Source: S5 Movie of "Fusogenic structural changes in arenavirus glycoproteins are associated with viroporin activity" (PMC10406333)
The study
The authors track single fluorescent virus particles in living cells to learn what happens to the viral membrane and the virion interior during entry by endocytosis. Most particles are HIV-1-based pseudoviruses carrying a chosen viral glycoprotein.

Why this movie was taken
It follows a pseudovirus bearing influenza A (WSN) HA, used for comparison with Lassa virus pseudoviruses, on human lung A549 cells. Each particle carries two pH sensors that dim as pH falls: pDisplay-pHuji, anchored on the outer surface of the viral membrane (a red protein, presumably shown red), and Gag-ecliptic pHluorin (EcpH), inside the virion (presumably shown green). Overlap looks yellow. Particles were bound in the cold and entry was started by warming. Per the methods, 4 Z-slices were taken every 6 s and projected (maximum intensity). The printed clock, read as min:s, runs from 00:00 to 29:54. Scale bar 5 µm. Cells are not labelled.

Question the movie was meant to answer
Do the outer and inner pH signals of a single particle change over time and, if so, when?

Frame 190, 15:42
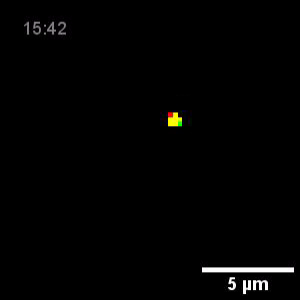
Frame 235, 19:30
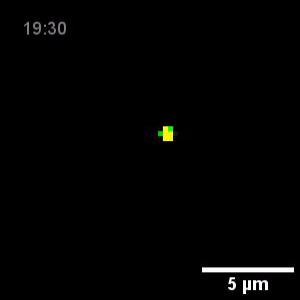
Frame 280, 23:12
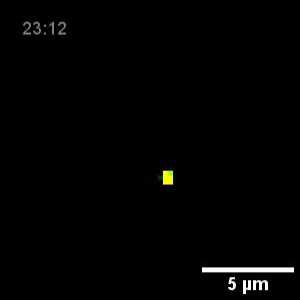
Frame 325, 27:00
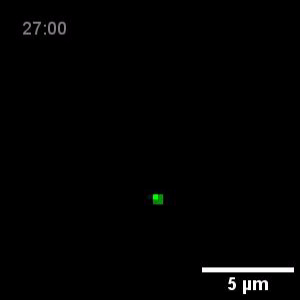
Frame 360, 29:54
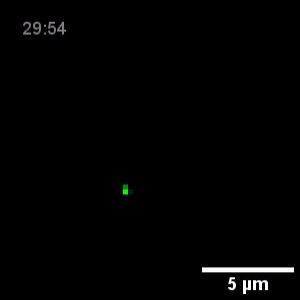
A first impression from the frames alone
The interior sensor outlives the outer sensor by at least six minutes. Seen: from 23:54 to 29:54 every sampled frame shows EcpH without pHuji, reduced but still present at the end. Known: both sensors dim in acid, and pHuji responds to milder acid than EcpH. Inference: the virion is probably in an acidic lumen with an interior that is not fully acidified. Three explanations differ biologically: an intact membrane that keeps protons out without M2, an early small fusion pore holding the interior near cytosolic pH while Gag stays in place, or an endosome acid enough to quench pHuji but too mild to trigger HA or quench EcpH. The notes weigh the first two and give the third little attention.

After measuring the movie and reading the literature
Virus interior stays lit after its surface dims
In the one particle shown, the acid sensor on the outside of an influenza-type test virus goes dark at about 23.8 minutes while the sensor inside stays visible, though fading by roughly half, for the remaining six minutes; the authors already report and plot this event.

What cannot be tested comes first: this movie has one particle, no fusion marker, no pH-insensitive reference and no pH recovery. So the event is seen, and its cause is inferred.

A virus in an endosome is surrounded by a compartment that turns acid. Here the outer surface carries pHuji (red) and the interior Gag-EcpH (green), so the colours ask whether protons cross the viral membrane.

In 1 of 1 particle, red is steady from 12 to 22 min, collapses between 23:42 and 23:54 and does not return in 61 later time points. Green is detectable in all 61, though almost lost in two. A display threshold does not explain this: where green is as bright as before, red is at most 7 against 34 earlier. The same measurement finds interior loss in the Lassa movie S4, where green drops to 8% about 24 s after red reaches 11%.

Green is not constant. It fades by about half on the authors' trace (about 480 to 270, by eye) and more on the clipped display. The rate is near the passive proton leak the authors measured elsewhere, but evidence also points away from pH: both channels start to sag before red is lost, the particle begins to move at 22.9 min, and the authors' YFP photobleaching rate is similar. The fade is unexplained.

The best reading, about 65%, is an acid endosome around a particle whose membrane slows proton entry. A mildly acid endosome with an equilibrated interior fits badly: an uncalibrated calculation with the published pKa values puts the lumen near pH 6.5, where EcpH would fall to about a third at once. A fusion pore remains possible (about 20%): few influenza particles fuse (about 3% of 975), but those that do mostly fuse by 20 min, and a fused Machupo particle also shows interior fading, although the S2 influenza particle stays nearly level after release. About 6% of Lassa lags exceed 6 min (by eye), so six minutes in one particle does not prove an intact membrane.

The paper reports this event: Fig 3C plots it at 23.9 min 'with EcpH signal maintaining', and the text says the same. The principle is also known from influenza virions with M2 blocked. What remains is the remark that EcpH fades, already visible in Fig 3C. Confirmed, ordinary, already reported; scored low.

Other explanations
1) Fusion pore holding the interior near cytosolic pH, about 20%; not excluded. For: no content marker here; about 90% of IAVpp fusions that occur are done by about 20 min (by eye, Fig 1E), so fusion before 23.9 min is plausible in time, and pHuji may stay facing the lumen. Against: only about 3% of 975 IAVpp release content in A549 cells (by eye, Fig 1D); in S2 the interior YFP stays nearly level after release, -0.015/min [-0.025, -0.003]. But a Machupo particle in Fig 1C shows YFP fading in the minutes after fusion, so fading does not rule out fusion.
2) Endosome too mild to quench EcpH, with interior equilibrated, about 8%. Against: with pKa 7.7 and 7.1 and Hill slope 1 assumed, pHuji at 22% implies pH about 6.45-6.60, where EcpH would be 33-36%; the trace is near 90% in the first minutes (by eye). Not calibrated on this particle. A mild lumen with an intact membrane, and whether HA was triggered, cannot be told.
3) pHuji bleached or removed, about 4%. Against: flat red at 12-22 min, then loss in about 0.2 min. No recovery test.
4) Focus, movement or bleaching as contributor to the EcpH fade, about 50%. For: green CV rises 0.11 to 0.54 after movement starts; both channels sag beforehand. Against: no relation to step size (rho 0.03, p 0.83); 12-22 min slope about zero. Cannot produce the selective red loss.
5) Track swap to the stray green object, about 2%: it was top right and gone by about 12 min (supplied frames).

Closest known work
Nearest: PMC10406333 (source, opened): same particle, result and intact-membrane reading. Left as new: only a remark that EcpH fades by about half, which Fig 3C already draws.
PMC3295812 (opened in passages): rimantadine block of M2 prevents interior acidification in single influenza virions, and pore formation does not need it. Same principle; real virions in vitro, no outer sensor.
PMC3739801 (opened in passages): HIV fusion raises intraviral pH with content loss; basis of the fusion-pore rival.
PMC4065388 (opened in passages): loss of surface EcpH marks entry into acidic endosomes; avian retrovirus, no interior pH sensor in the passages read.
PMC9410554 (opened in passages): Lassa particles acidify inside before fusion; opposite behaviour.
PMC6448856 (opened in passages): model of M2-driven virion acidification.

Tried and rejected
Step size as cause of green fading (no correlation). Display threshold as cause of red loss (matched-green test). Red recovery (none, 61 of 61). The 23:18 red loss as early acidification (both channels dip and recover). Flat S2 signal as proof against a pore: weakened by Fig 1C. A re-track of S2 with a wider radius lost the particle before fusion, so only its post-fusion part is used; the earlier track shows the red loss. Fig 3C could only be read by eye.

